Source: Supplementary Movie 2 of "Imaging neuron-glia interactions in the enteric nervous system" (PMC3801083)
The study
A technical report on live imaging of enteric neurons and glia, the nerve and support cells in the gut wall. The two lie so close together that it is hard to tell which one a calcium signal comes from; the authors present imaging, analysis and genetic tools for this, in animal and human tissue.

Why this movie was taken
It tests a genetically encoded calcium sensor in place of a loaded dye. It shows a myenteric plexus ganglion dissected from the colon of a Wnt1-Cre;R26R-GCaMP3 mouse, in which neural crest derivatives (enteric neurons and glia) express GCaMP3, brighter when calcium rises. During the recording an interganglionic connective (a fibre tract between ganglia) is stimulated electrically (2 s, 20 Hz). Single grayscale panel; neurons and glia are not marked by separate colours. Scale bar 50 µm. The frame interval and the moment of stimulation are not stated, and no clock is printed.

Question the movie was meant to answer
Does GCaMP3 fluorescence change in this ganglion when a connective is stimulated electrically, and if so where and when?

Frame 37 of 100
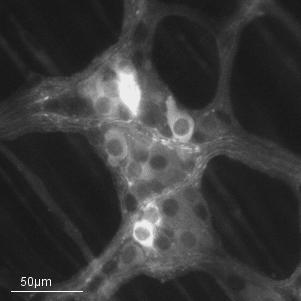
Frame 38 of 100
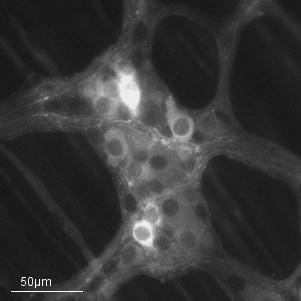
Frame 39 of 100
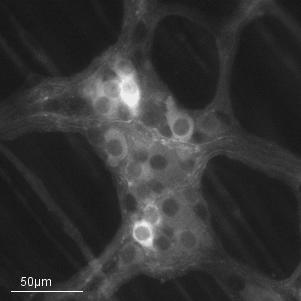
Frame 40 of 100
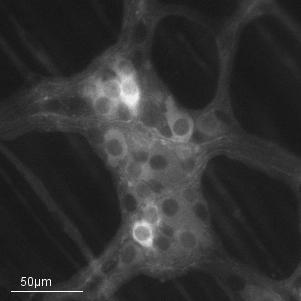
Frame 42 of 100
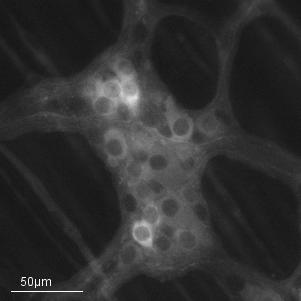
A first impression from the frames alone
A late-fading wavy strand may be the upper responder's own process, pointing to antidromic activation. Seen: as the crossing fibres dim from frame 37, one thin wavy strand stays visible to about frame 44–46, longer than most of the bundle. It meets the tapered lower end of the saturated upper cell and runs toward the right-hand connective. Inference: it could be that cell's axon, with calcium recovering nearer the pace of the soma than of the passing axons. The strongest response could then come from spikes travelling back along a directly stimulated axon, not from synaptic input. The notes list both routes but name no anatomical candidate. Overlap with an unrelated fibre is a real alternative.

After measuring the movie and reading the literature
A slow-fading nerve strand below a bright cell
In one gut ganglion, one thin strand just below the strongest-responding nerve cell stayed bright longer than the fibres beside it, but no join to that cell was found and other fibres fade as slowly, so the movie does not show that the cell was fired backwards along it.

The tests this idea needs most, filling the cell to trace its axon and blocking synapses, cannot be done on a movie. The one test of a join that could be run came out against it.

When a connective was stimulated, fibres crossing this ganglion brightened at once and several nerve cells followed. The first reader noticed one wavy strand below the brightest cell fading late, and suggested it was that cell's axon and the cell had been fired backwards.

The strand's late fading is real, in the one ganglion and one stimulus available. In 6 of 6 short segments it fades more slowly than the tissue on both sides, against 0 of 5 segments of the left fibre approaching it. The late signal exceeds 8 of 8 baseline blocks and survives realignment. The change of pace falls near the cell's tapered end, the best point for the reader.

Several measurements go against the rest. Along the line from the tip to the strand the late signal falls to zero before rising again; a filtering halo may contribute, so a join is unproved rather than excluded. Under the large right neuron only 3 of 8 segments stand out, so the path to the right connective is not continuously slow. The strand does not keep the cell's pace: 5.4 to 7.5 frames against 4.4 to 4.7 in the same window. Slow fading is common: 37 late features remain across the field, of which the strand is 2, and 16% of distant fibre pixels fade as slowly as its slowest-common value of 4.7 frames. About half its raw late visibility is a resting structure, and its lower part adjoins a glial nucleus. My own preferred reading is not clean either: continuity with the left fibre is weak in the late frames.

Even a proven axon would not show backward firing, because a synaptically driven cell also sends spikes into its axon. Tract and cell begin rising in the same frame. In the nearest paper I opened, PMC8365335, nicotinic block cut connective-evoked responses by 65%, favouring synapses while leaving room for some direct activation.

The source paper shows the strand unmarked in Figure 5C and, in what I read, discusses neither its parent nor the route. No other movie repeats the test.

Seen: one late-fading strand near one cell. Untested: whose it is, why it clears slowly, which way spikes travelled. I give 22% that it belongs to the upper cell and 8% to backward firing.

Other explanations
1) Process of the upper cell (about 22%). For: decay steps from 3.1-3.4 to 5-8 near the tip; the cell tapers towards the tract in Figure 5C. Against: bridge signal drops to zero; strand slower than soma; middle stretch decays like the bundle.

2) Antidromic firing as the main cause of the strong response (about 8%; a subset of rival 1). Against or silent: a synaptically driven cell would light its axon too (inference); tract and soma first rise in the same frame, far longer than conduction plus synaptic delay (inference); which connective was stimulated is not stated. Published block experiments favour synapses.

3) Glial signal as the whole explanation (about 10%; probably a minor contributor). A Sox10 nucleus at about (165,134) in Figure 5E, at a glial cell the paper marks as ATP-responding, adjoins the strand's lower part. The nucleus region goes from 107 to the ceiling of 200 under ATP. Against: the strand rises at once and its upper part is away from that nucleus.

4) Motion, haze or refocus as the whole explanation (about 3%). Flank subtraction, realignment and 8 of 8 null blocks leave the signal.

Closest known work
Nearest opened: PMC8365335 (passages). GCaMP6f in mouse colon cholinergic myenteric neurons, connective stimulation. Same: trains to a connective evoke somatic calcium. Differs: drugs used; nicotinic block cut responses by 65% and presynaptic calcium-channel block by 68%, read as synaptic; no axon traced in the passages seen. Left as new here: only a description of one late-fading strand and the spread of fibre decay in one ganglion.

PMC5816811 (opened) and PMC6504831 (opened): same mouse line, focal electrode on a fibre tract, 20 pulses at 20 Hz; read as fast to slow synaptic events. No strand traced to a cell in the passages seen.

PMC12159760 (abstract only): neocortical cells respond after synaptic block, showing antidromic activation by calcium imaging. Same logic with the decisive control; different tissue.

PMC4639702 (abstract only): GCaMP3 in intact colon; different question.

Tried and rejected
Drift as the cause: realignment leaves the excess. Haze alone: flank-subtracted excess persists. Resting brightness alone: base-subtracted signal beats 8 of 8 baseline blocks. Part of the large right neuron: its rim and apical process fade faster from frame 37 (3.3, 2.6). Soma-paced decay: strand is slower. Join to the cell: not found. Clean continuity with the left fibre: not found in late frames. Rise order as a test of direction: frames too coarse. ATP movie as identity test: saturates. Ten literature searches over titles and abstracts found no paper tracing a slow-fading strand to a myenteric cell.

